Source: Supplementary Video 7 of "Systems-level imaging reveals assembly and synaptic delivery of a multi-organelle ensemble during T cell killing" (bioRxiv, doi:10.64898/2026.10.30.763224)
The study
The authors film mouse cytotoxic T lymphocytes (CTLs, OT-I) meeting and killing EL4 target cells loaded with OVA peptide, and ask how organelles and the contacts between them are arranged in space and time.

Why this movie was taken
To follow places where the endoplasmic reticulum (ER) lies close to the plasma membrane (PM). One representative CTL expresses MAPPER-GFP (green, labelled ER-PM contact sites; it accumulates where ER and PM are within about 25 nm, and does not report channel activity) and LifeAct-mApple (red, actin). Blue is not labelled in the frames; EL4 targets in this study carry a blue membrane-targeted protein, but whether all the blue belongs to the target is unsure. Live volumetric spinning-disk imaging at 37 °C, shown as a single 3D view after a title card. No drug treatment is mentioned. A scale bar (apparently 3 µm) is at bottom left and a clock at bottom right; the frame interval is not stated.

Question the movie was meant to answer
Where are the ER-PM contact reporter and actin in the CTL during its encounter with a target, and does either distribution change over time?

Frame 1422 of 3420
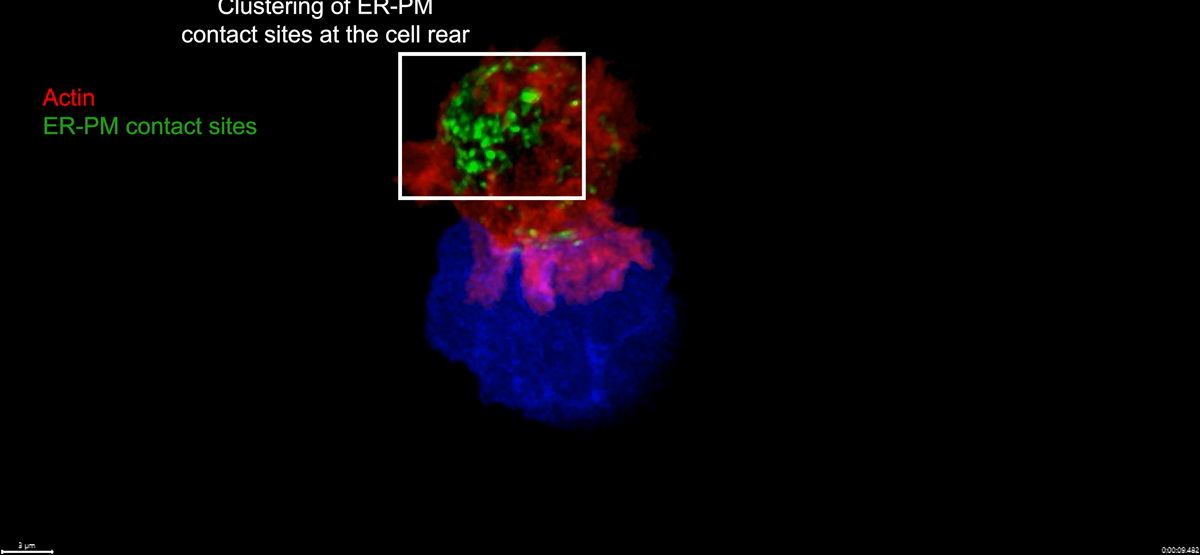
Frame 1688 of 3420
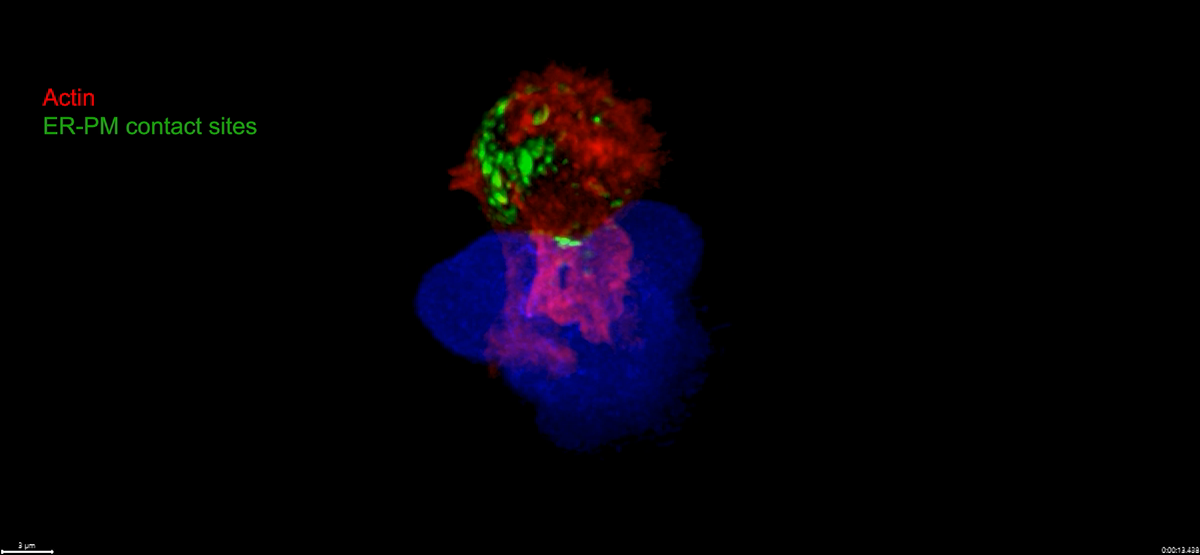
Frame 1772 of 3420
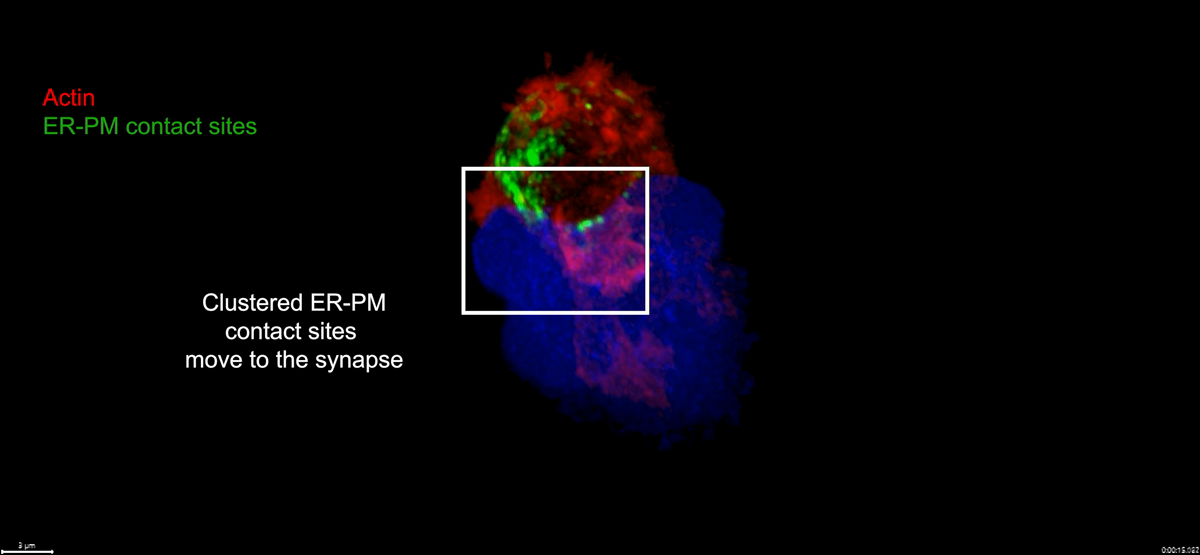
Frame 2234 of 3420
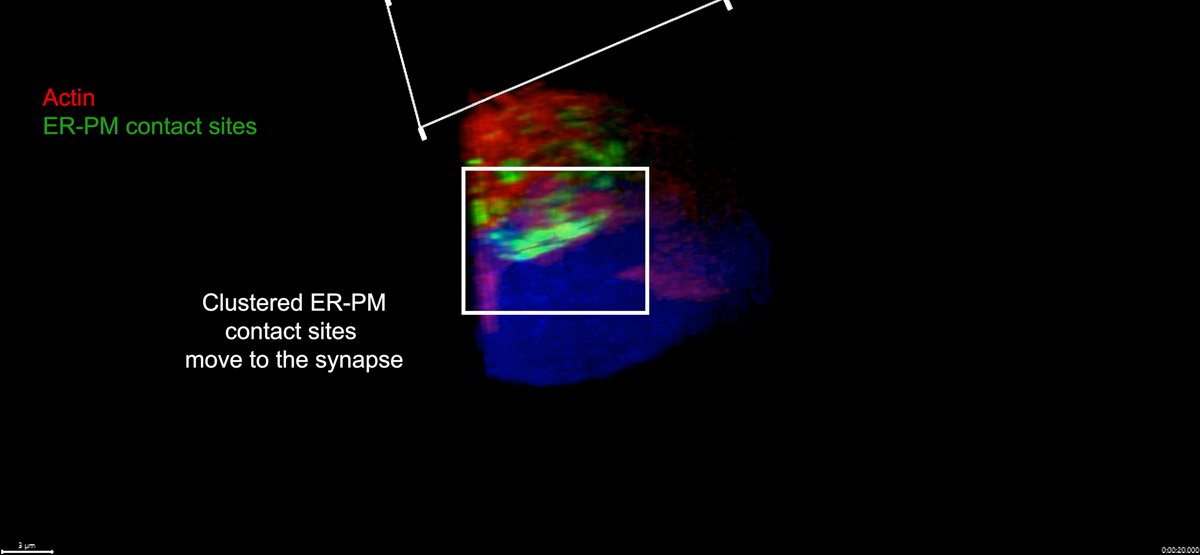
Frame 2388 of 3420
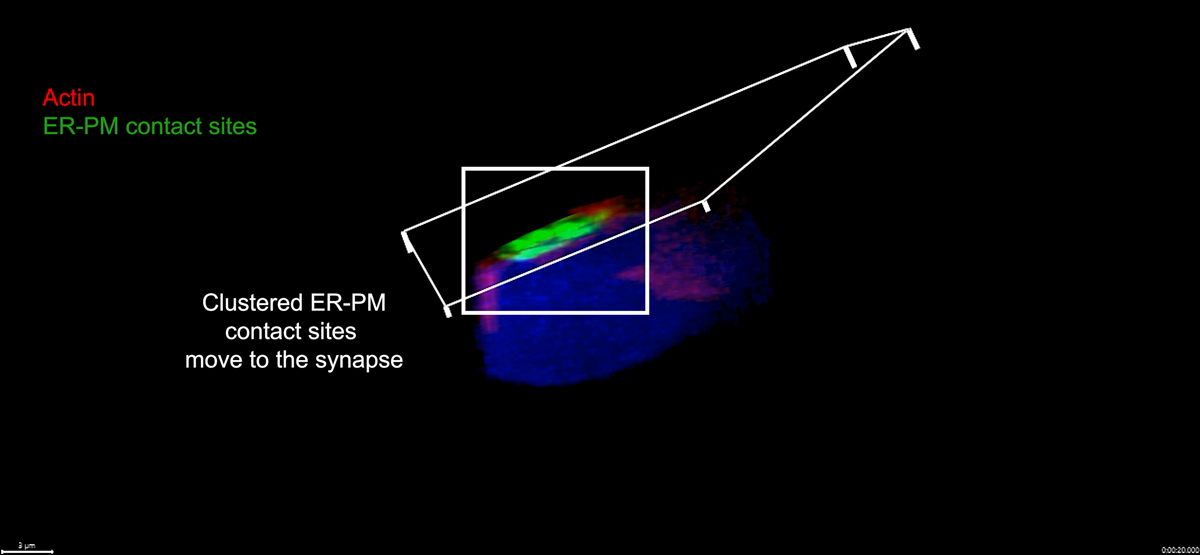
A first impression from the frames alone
Target lobes swell before the main contact cluster reaches the synapse. The EL4 cell loses its ridged texture and grows rounded lobes between about clock 9.5 and 13. The dense MAPPER band forms only between about 15 and 20. If the lobes report perforin injury, the lethal hit came while only the small early contact group was at the synapse, so the large transfer could serve a later step such as calcium maintenance, membrane retrieval or termination. Injury is inferred, because no death or secretion marker is shown and the target had changed shape earlier too.

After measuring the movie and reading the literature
Target cell bulges before contact cluster arrives
In the one killer T cell filmed, the gripped target cell bulges on either side of the grip while the T cell's main ER-membrane contact cluster is still on its way, but part of the target's apparent change is a display change and nothing in the film shows whether the target has been injured.

The question is whether the EL4 target was hurt before the CTL's large cluster of ER-plasma membrane contacts reached the synapse. The deciding tests cannot be run: there is no secretion, calcium or dye reporter, no target without peptide, and only one MAPPER cell to look at.

In that one cell (1 of 1) the order is there. Rounded lobes appear from clock about 11 at left and 13 at right, while most MAPPER is at the CTL's rear or side. The front quarter of the CTL holds 3% of bright MAPPER at clock 9, 14% at 14, 30% at 15 and 53% at 18, then 50% and 41% before a camera turn. The advance overlaps with the lobes rather than starting after them.

The target's change is smaller than described. At frames 1465-1507 the same volume is shown with blue brightened, which by itself enlarges the outline by 19% and removes 1.4 of the 3.2 units of texture lost by clock 12; the rest remains unexplained. Projected area is then roughly flat, but volume was not measured and one lobe is clipped. Solidity dips to 0.88 at clock 14-15 and returns to 0.92 at 17, yet camera angle alone moves it from 0.896 to 0.921 near clock 0. I therefore do not claim measured reversal, and I withdraw an earlier claim of target compaction by clock 2.

Injury is untested. The lobes flank the CTL and its actin, which suits deformation or rounding up; this is inference. They are also bleb-like, and ragged edges and a separate blue body appear at clock 30-31, though the target stays one main body. Of four other movies opened, none has comparable lobes before delivery; three allow the order to be judged. Video 6, the one death seen, shows small knobs earlier and bursting after delivery, which dates the burst, not the hit.

The paper reports the MAPPER transfer and Fig. 5c outlines a lobed target at 495 s without comment. If the clock unit is 45 s, the cluster arrives at 13-15 min, later than the 6-12 min published for centrosome docking in these cells. Granules may thus have arrived earlier, which favours an early hit. Release before centrosome polarisation already has precedent, and so has reversible perforin damage.

Verdict: timing partly confirmed; lethal hit not supported. Uninjured deformation about 60%, early hit about 20%, display, view, clipping or neighbour about 20%. The decisive test is MAPPER with fusion and target-injury reporters, with no-peptide and perforin-deficient controls.

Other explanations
(1) Early sublethal or lethal perforin hit before the cluster arrives, about 20%. For: smooth lobes during contact; secretion before centrosome polarisation is cited in PMC5826174; reversible perforin injury is known (PMC8410835). Untested: no injury or secretion marker. Against: no burst by clock 35; in the one movie opened that shows death (Video 6, 1 of 1) it follows delivery, as in Fig. 3d (organelles at the synapse 5:15, death 7:30), which may be the same cell. That evidence concerns bursting, not when the hit was delivered.
(2) Display, clipping, camera angle or a neighbouring EL4 cell accounts for most of it, about 20%. For: blue range change and clipped edge; angle-dependent outline; neighbouring blue cells in Fig. 5c that the movie does not show. Against: lobes change in a nearly fixed view (frames 1555 to 1591), and a lobe beside the CTL is inside the authors' own target outline at 495 s.

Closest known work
NEAREST opened: PMC5826174, review stating that granule release can precede MTOC polarisation, citing Bertrand 2013 (PMC3625254, not opened). Same idea of an early hit; it concerns granules and MTOC, not ER-PM contacts. What is left as new: only the order of target lobes and MAPPER transfer in one cell.
PMC4448150 (opened): OT-I/EL4, granules cluster at about 2.5 min and the centrosome reaches the synapse at 5.8 min; no MAPPER in what I read.
PMC8302442 (opened): OT-I/EL4; centrosome docked in 80% by 600 s and 100% by 750 s with strong ligand; granules usually arrive with it. The 13-15 min here would be late, so MAPPER arrival need not mark centrosome arrival, and granules could have arrived earlier; this speaks for rival 1.
PMC8410835 (opened): reversible sublethal perforin damage with target reporters absent here.
PMC6881447, PMC9184626 (abstracts only): background.

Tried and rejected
First segmentation was broken by the white annotation box from about frame 1700; its solidity of 0.6 was an artefact, replaced in a check. The opening-based lobe area (1,358-6,808 px) was noisy and did not follow visible lobes. Threshold sweep: area and solidity depend on view and threshold; the 0.83 minimum at clock 30 holds at the lowest threshold, while at the highest the minimum is 0.731 at clock 35. The spread-to-compact claim was withdrawn. Reversal of the lobes is kept only as a visual impression. Projected area cannot exclude a volume increase.

